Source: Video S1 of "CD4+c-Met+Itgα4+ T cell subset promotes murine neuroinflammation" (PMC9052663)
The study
The authors study CD4+ T cells with or without the receptor c-Met (the receptor for hepatocyte growth factor) in a mouse model of multiple sclerosis, in cell culture and in patient samples.

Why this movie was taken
It is a shear flow assay of how T cells interact with a blood vessel lining. T cells from 2D2 mice (T cell receptor, Vα3.2, specific for a myelin peptide) were polarized to Th1 in vitro and perfused over a monolayer of human umbilical vein endothelial cells (HUVECs), activated with TNFα and IFNγ and then with CXCL12, at 37 °C and flow typical of small venules/capillaries. Left panel: CD4+Vα3.2+c-Met- cells; right panel: CD4+Vα3.2+c-Met+ cells. Phase contrast, no fluorescent marker. T cells on top of the HUVECs look phase-white; T cells beneath them look phase-black. One image every 30 s; printed clock 0.0 to 49.5 min. The methods describe 6 min of T cell perfusion, then 50 min of wash buffer; where the clock's zero falls in this is not stated. No scale bar.

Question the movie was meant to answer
How do the T cells behave on the endothelium over time under flow, and do the two populations differ?

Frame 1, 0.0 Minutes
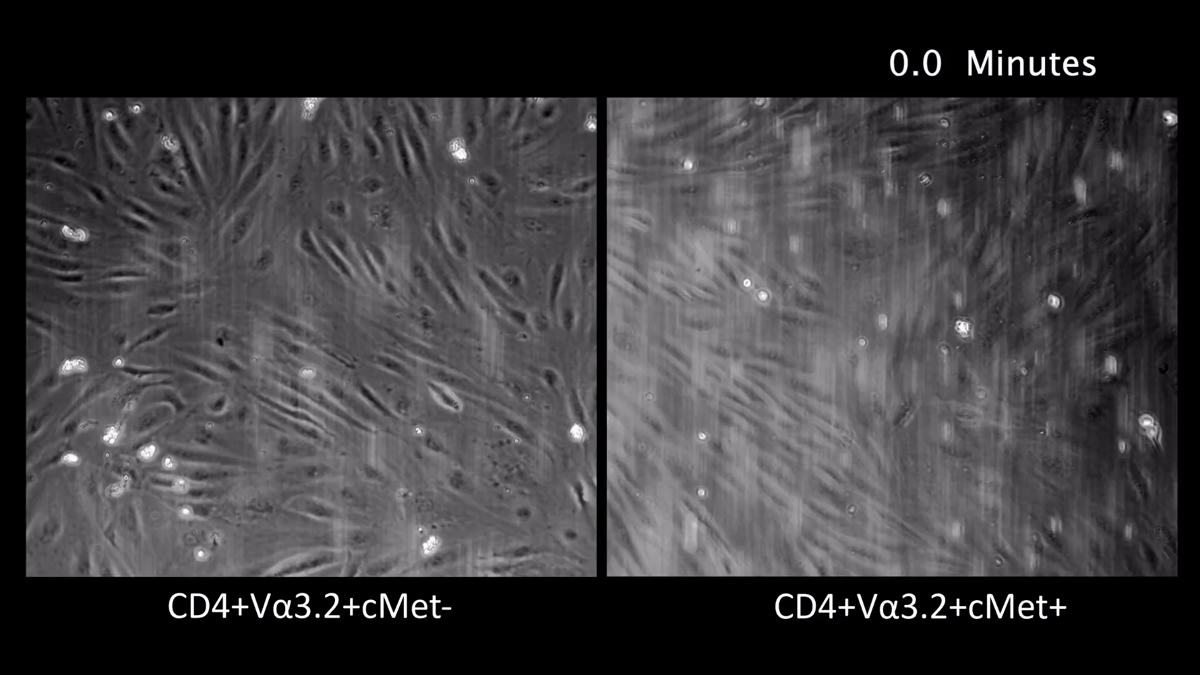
The system is a model of an inflamed vessel wall. Elongated human endothelial cells form a monolayer, and mouse myelin-specific Th1 cells flow across it. In other studies, TNFα and IFNγ make endothelium display adhesion molecules such as ICAM-1 and VCAM-1. CXCL12 acts through CXCR4 on T cells to activate the integrins LFA-1 and VLA-4, so that a cell carried past can be captured, arrest, spread, crawl and sometimes cross the endothelium. Human endothelium is not expected to present the myelin peptide to these mouse T cells, so adhesion and migration are tested here rather than antigen recognition. The comparison asks whether c-Met+ cells perform these steps differently from c-Met- cells.

The assay appears to be in its earliest stage. Streaks and elongated ghosts along a common axis, especially over the c-Met+ panel, are probably T cells carried through during the exposure, suggesting that perfusion is still under way. A few compact, phase-white cells lie on each monolayer, many still round, but one frame cannot separate firm arrest from brief contact. The brightest clumps, notable on the c-Met- side, could be aggregates or detaching endothelial cells. I cannot identify a phase-black T cell beneath the endothelium with confidence, and the softer, unevenly lit c-Met+ image makes early counts unsafe to compare.

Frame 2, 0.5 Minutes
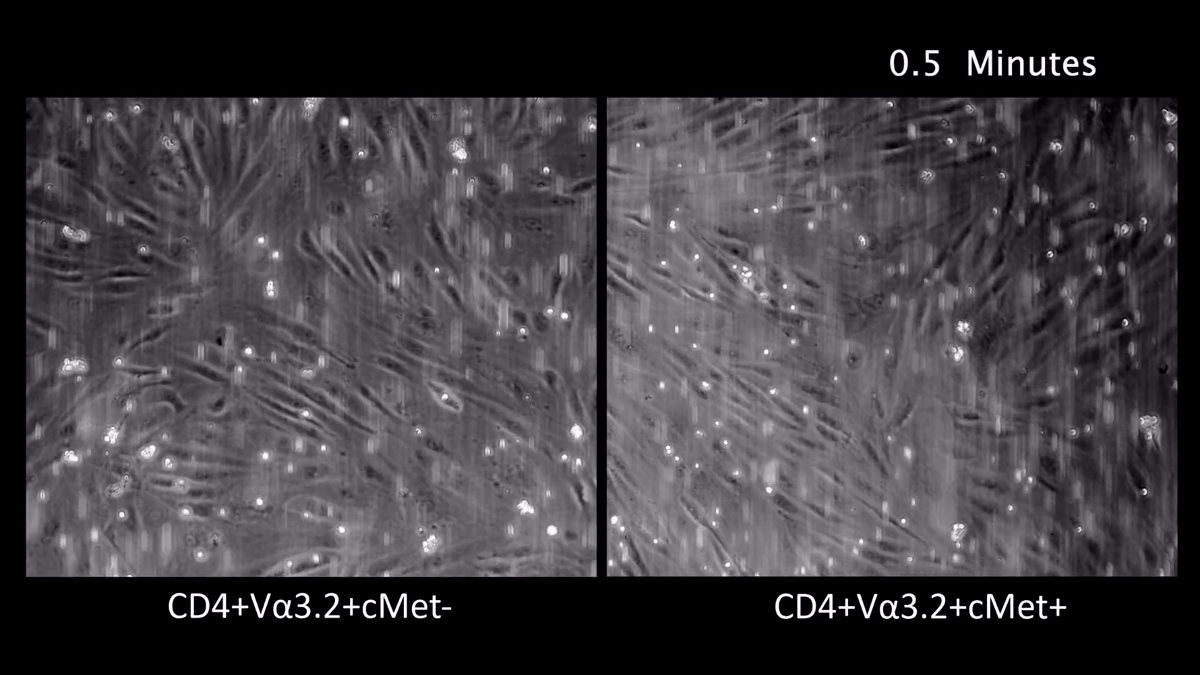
T cells are now reaching both endothelial monolayers in large numbers, and capture from the flow has begun. Within 30 s, many small, round, phase-white cells have appeared over c-Met- and c-Met+ fields alike. The sharply outlined ones barely moved during the exposure, so they are probably arrested or held in slow contact, while blurred, streaked cells are still being carried past. Streaks now cross both fields, so their earlier prominence on the c-Met+ side probably reflected delivery timing rather than a difference in adhesion.

Such rapid capture fits integrins being switched on within seconds by endothelial-bound CXCL12, as known from other work, though the movie does not show the molecules. Most cells remain round, with no clear spreading, crawling or crossing yet. The c-Met+ field looks densely populated, but its sharper focus and unknown cell input prevent a fair comparison. Several bright clumps on the c-Met- side stayed in place, so those are attached rather than drifting through.

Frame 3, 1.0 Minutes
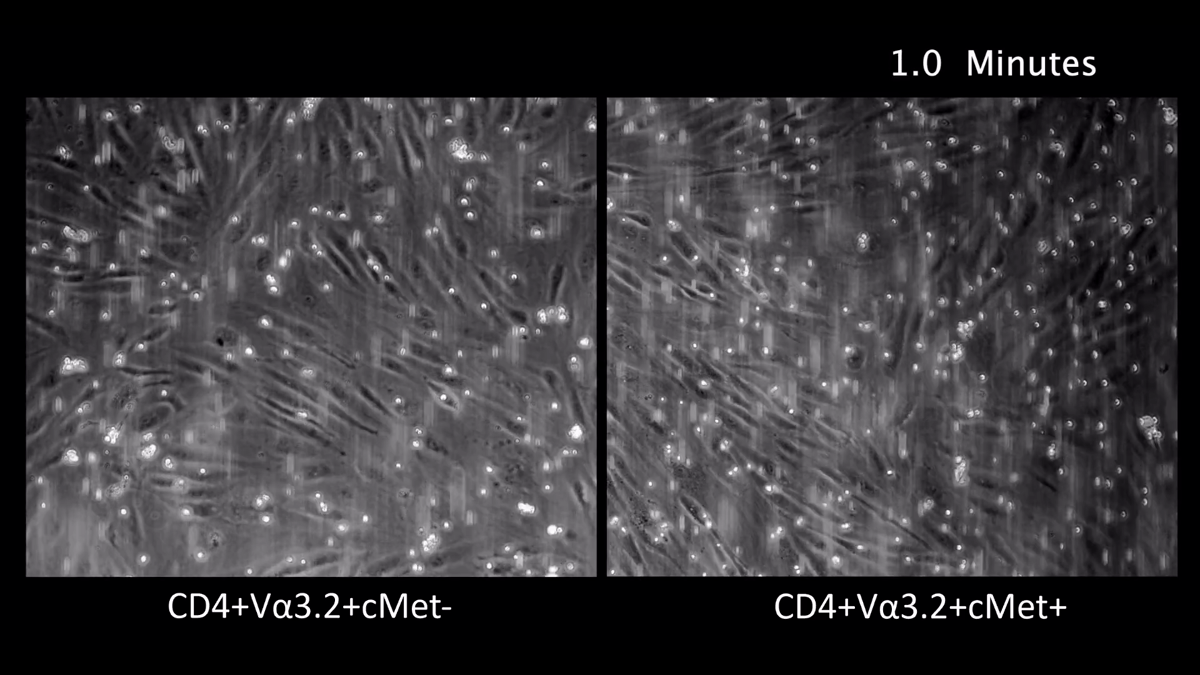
T cells are accumulating on both endothelial monolayers because capture now outpaces loss. Over 30 s, both populations gain many compact, phase-white cells, while streaks show that more cells are still being delivered.

On the c-Met+ side, many individual cells remain at the same spots on the endothelium, which supports firm arrest under flow for that subset. Others are gone from their earlier positions, so a sharp outline alone did not prove arrest: some were probably tethered briefly, then released or displaced. This split fits integrin-dependent sorting, in which only cells that form enough strong bonds resist shear, though the bonds are not visible here.

A few new cells lie beside captured cells or clumps. Bound T cells may be catching others from the stream, but favourable patches of endothelium or delivery of preformed clusters could look the same.

Most cells are still round, and I see no convincing spreading or crossing. Ongoing input still prevents an adhesion comparison between the populations.

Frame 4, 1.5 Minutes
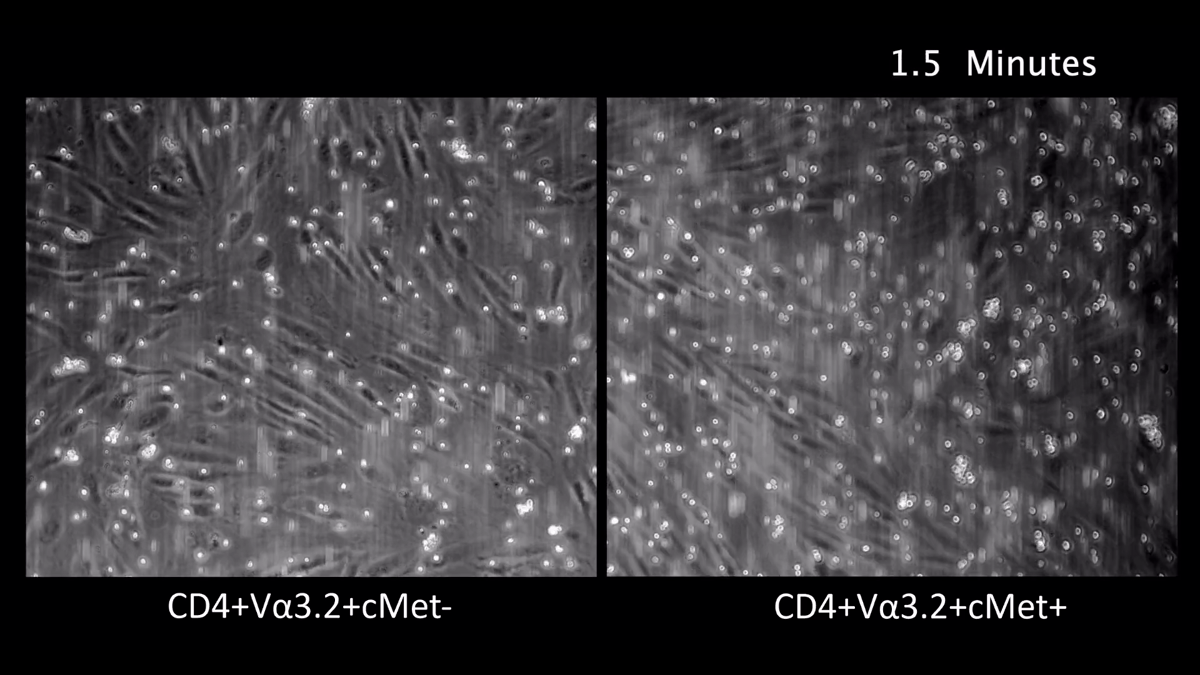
T cells keep accumulating because capture outpaces loss, but turnover is still high. On both monolayers somewhat under half of the cells seen 30 s ago hold the same place on the endothelium, hardly more than in the interval before, while others stream past. Those that stay are withstanding shear, as integrins held in a high-affinity state would allow, although the movie does not report integrin activity. The rest were tethered only briefly or slid on, and new arrivals more than replace them.

Some stationary c-Met+ cells have gained an immediate neighbour and several clusters look larger. This makes secondary capture by bound T cells, or slowed flow beside them, more plausible, but arriving aggregates remain possible.

The c-Met- population also keeps its attached clumps and gains single cells, apparently more modestly. Unequal delivery could explain that difference. The ring-like look of c-Met+ cells probably reflects a focus shift, since the endothelium blurs too, and is not evidence of spreading. Neither population shows convincing crawling or crossing.

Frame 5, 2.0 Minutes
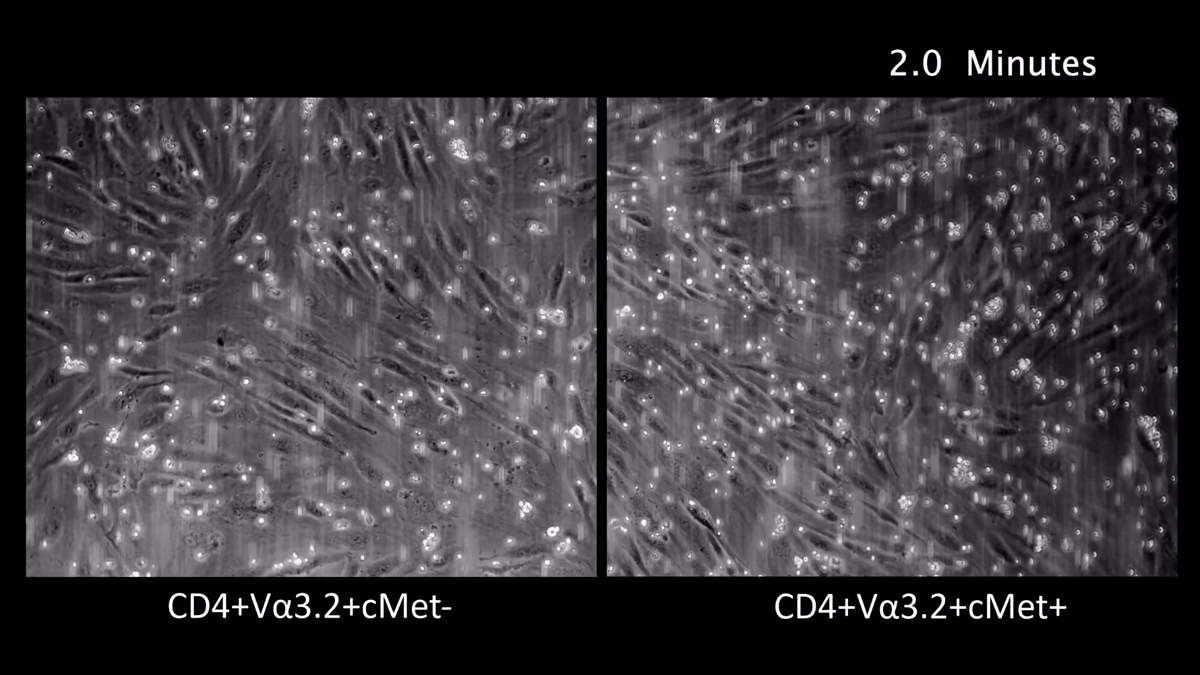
Arrested T cells and passing T cells are now roughly balanced in each 30 s step, while net capture continues. About half of the cells on each monolayer hold their places, including most clusters on the c-Met+ side; the other half have gone or shifted, and new cells more than make up for them. Many contacts therefore still fail under shear, and only a subset has built enough bonds to stay. Attached cells rise on both sides, by roughly an eighth among c-Met- cells and a sixth among c-Met+ cells, so delivery and capture have not clearly slowed.

One c-Met+ cluster looks looser, with separate cells around its edge. Its members may be settling onto the endothelium, or new arrivals may have joined, but changed focus could contribute. That same change brings endothelial outlines into better view and gives T cells a crescent look, so I would not read their new outline as polarization.

c-Met- cells also retain many attachments. Neither population shows convincing directed crawling or phase-black cells, so any crossing must come later.

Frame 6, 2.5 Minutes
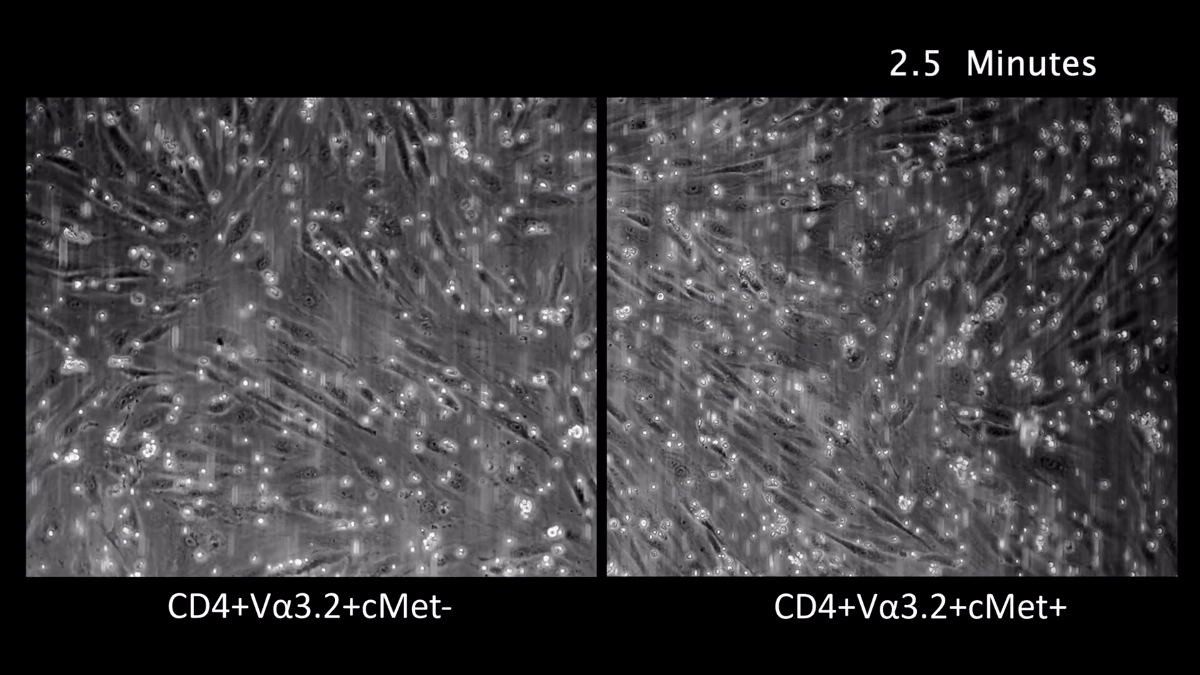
Capture from flow is still adding T cells to a mixed population of arrested and briefly tethered cells. c-Met- cells now dot more of their endothelium, and new c-Met+ cells appear between old ones, while nearly half of the cells present 30 s ago have moved on.

On the c-Met+ side, the larger clusters and many single cells hold their places, showing that their attachments resist shear. The loosened cluster keeps separate cells at its margin, so that change was not just focus. Two others look broader and more loosely packed: either passing cells joined, or members began to spread out onto the endothelium as they gained their own integrin contacts. A large blurred body beside another cluster is probably an aggregate arriving or passing, supporting delivery of preformed clumps as one source.

Some c-Met+ cells look slightly oblong. This could be early shape change, but focus has shifted and I cannot follow a front or directed path. I see no convincing crossing in either population.

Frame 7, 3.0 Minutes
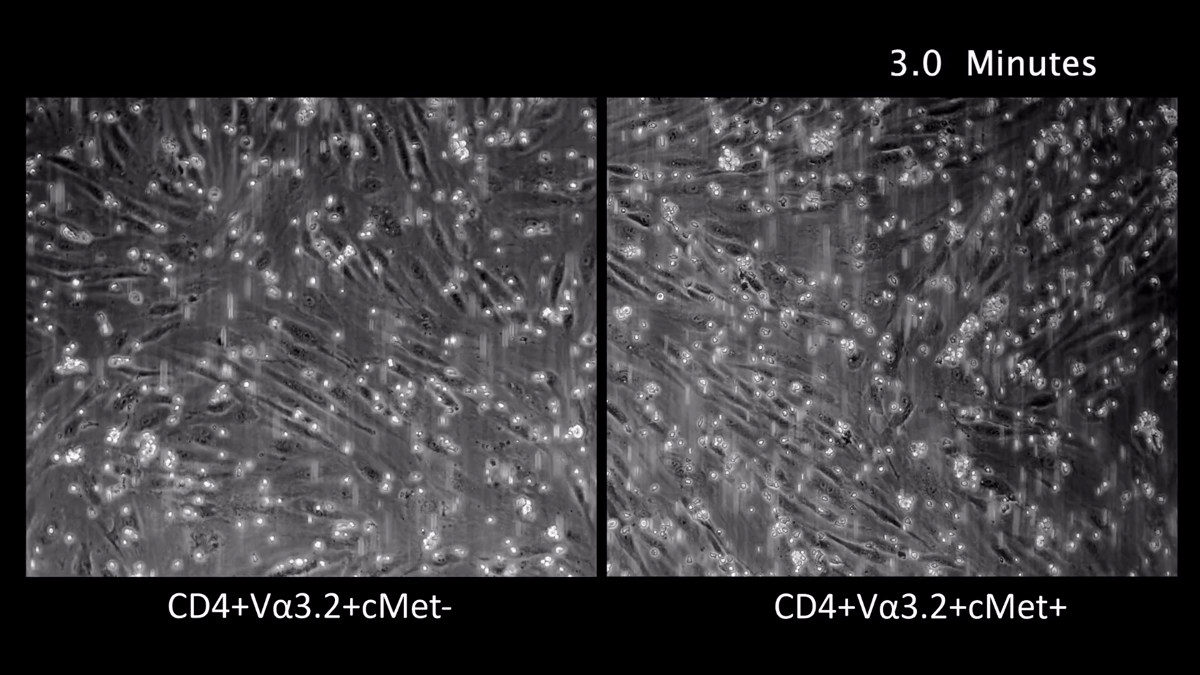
Preformed T cell aggregates are now clearly one source of the clusters, while some single cells show the first credible shape change. On the c-Met+ side, at least two large, many-celled clumps and a smaller one have appeared within 30 s where there were few or no cells, too abruptly for one-by-one capture to be the likely cause. The blurred aggregate seen earlier has gone, so it was passing or only weakly held. Among the established clusters, several keep their places, but one seems to have fewer members, as expected if outer cells hold neighbours rather than endothelium.

A few anchored c-Met+ cells stay oblong at the same spots, and others look angular. That persistence makes early spreading or polarization more likely than focus alone; probably actin is being reorganized downstream of integrin and chemokine signals.

c-Met- cells also hold on and gain neighbours, including around a lower clump. Neither population shows convincing crawling or crossing, and continuing streaks with uneven aggregate delivery still prevent comparing counts.

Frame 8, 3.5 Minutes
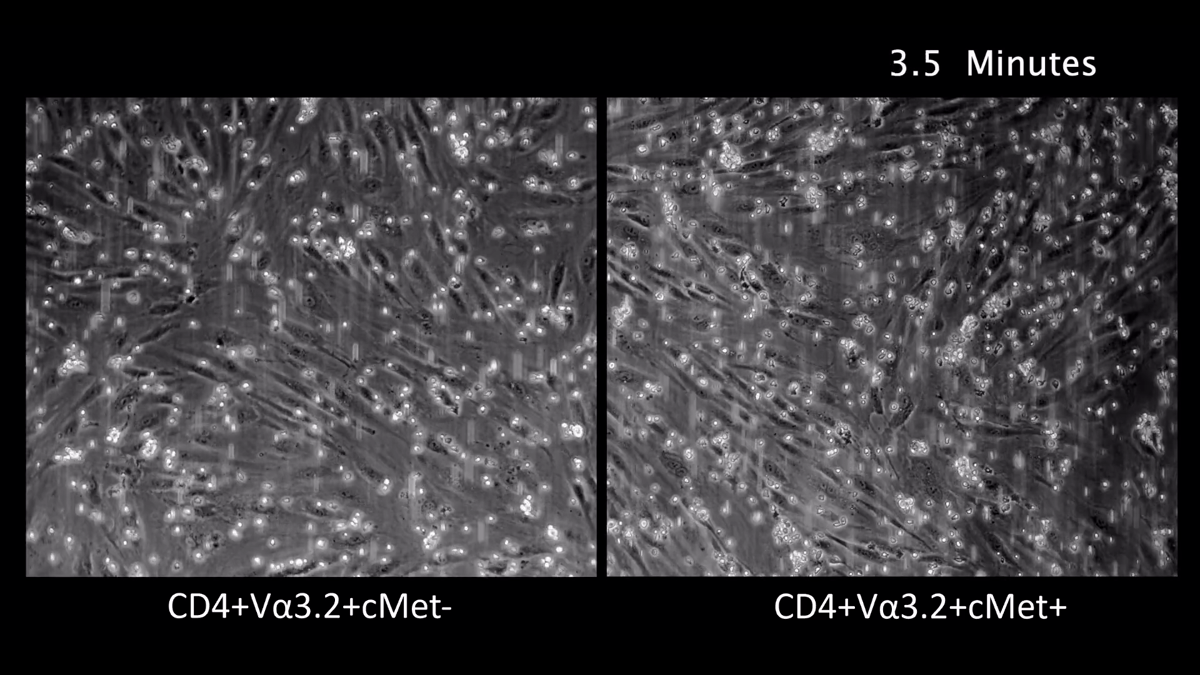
Spreading is becoming more convincing among arrested T cells, and delivered clumps are now resisting flow. On the c-Met+ side, the large many-celled clump and its neighbours keep their places on the endothelium, so at least some of their cells must be anchored. Many single cells also hold position but look more oblong or angular. A few at cluster margins have dark bodies with irregular outlines, as expected if flattening brings more of the cell against the endothelium. Underneath, actin is probably remodelling around integrin contacts, which would widen adhesion and prepare cells to crawl.

These dark cells are not yet evidence of crossing, because flattened, damaged or slightly defocused cells on top could look similar.

c-Met- attachment is still changing through gain and loss: an upper cluster has grown, whereas a large lower-left clump has shrunk, probably by shedding weakly held members. Streaks over both monolayers show that cells are still being carried through, so a population comparison remains premature.

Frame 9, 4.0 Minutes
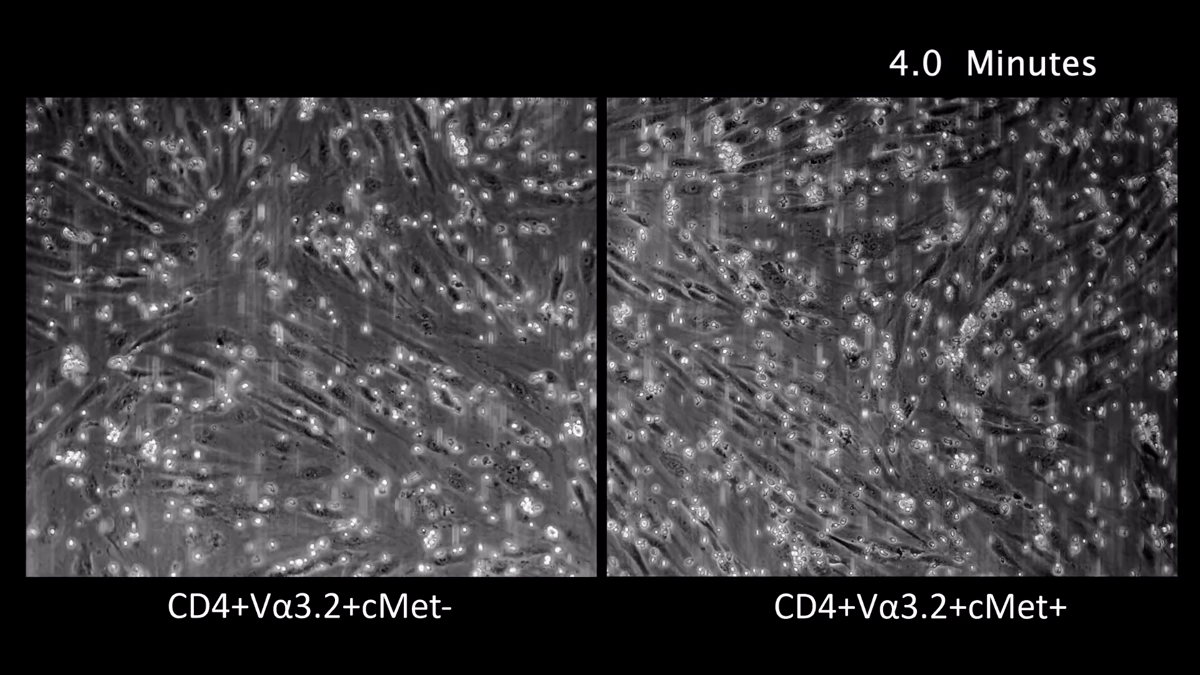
The first c-Met+ T cells are now turning phase-black, while sorting of firm from weak attachments continues. Beside the edge of an endothelial cell, a c-Met+ cell that was part dark 30 s ago is now wholly black, with a second black, elongated cell next to it. In this assay that look marks a T cell beneath the endothelium, so crossing has probably begun within minutes of arrest, although flattened or damaged cells on top could look similar. A c-Met- cell now shows a small dark tip on an otherwise white body, which could be a first protrusion.

Turnover is clearest among c-Met- cells. The central cluster, the loose group beside it and a lower clump all keep their places, yet several isolated round cells and a close pair have vanished within 30 s, and new ones lie elsewhere, some next to captured cells. Their attachments were probably too few or too brief to resist shear, whereas retained cells have built stronger integrin adhesion. A brighter, denser c-Met- clump has probably gained arrivals.

c-Met+ clusters mostly persist too, some looking looser. Streaks show that delivery continues, and I see no convincing crawling.

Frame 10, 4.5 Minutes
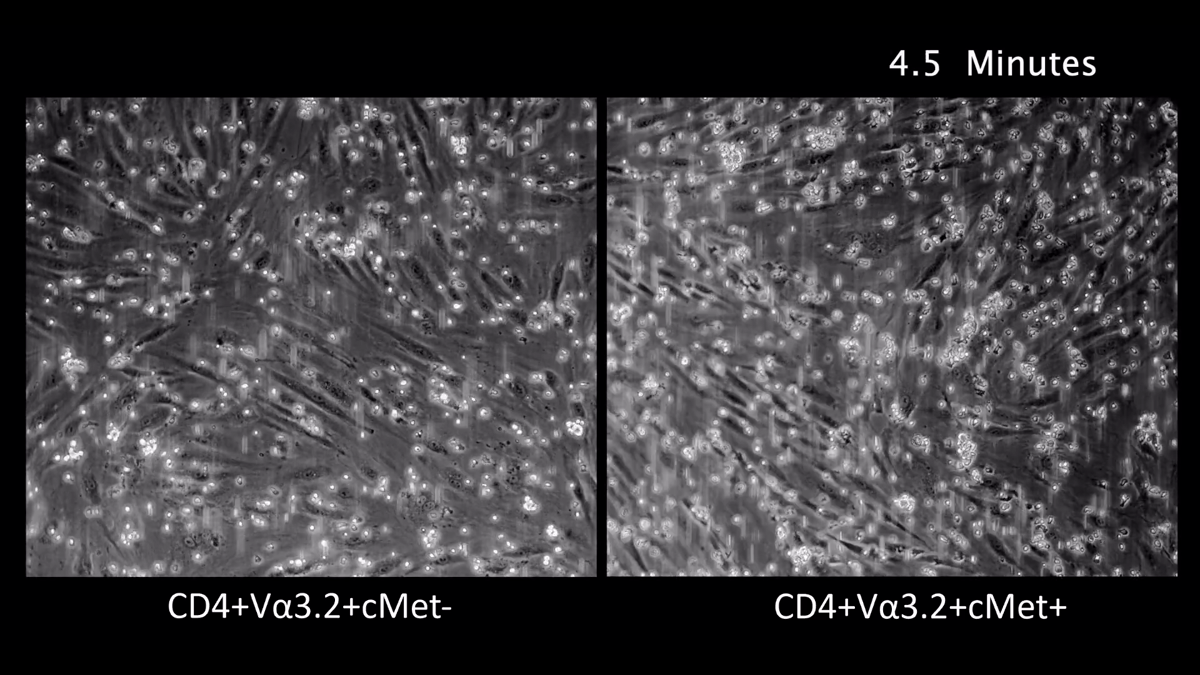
Clusters are growing around anchored cells, and single T cells are starting to push beneath the endothelium. One c-Met- cell now has a white cap joined to a dark extension that was only a tip 30 s ago, as expected if part of the cell has slipped under an endothelial edge while the rest stays on top. Near the c-Met- central cluster another dark body has appeared, and the early black c-Met+ cells are still there. Actin-driven protrusion is the likely engine.

On the c-Met+ side, one arrested clump has become a much larger, many-celled mass within 30 s. A blurred group of cells lay beside it along the flow axis, so a passing aggregate probably lodged there. Two other c-Met+ clusters have also filled in, and short rows and small groups of single cells have gathered nearby. Bound T cells or the slower flow beside them probably help retain newcomers, though patches of endothelium richer in ligand would look similar.

The c-Met- central cluster has also gained neighbours, and the lower clumps hold, but a dense clump at the left edge has shrunk. Cells attached mainly to each other are probably being stripped off while endothelium-bound members remain.

The softer focus over part of the c-Met+ monolayer weakens any reading of shape there. Streaks show continued delivery.

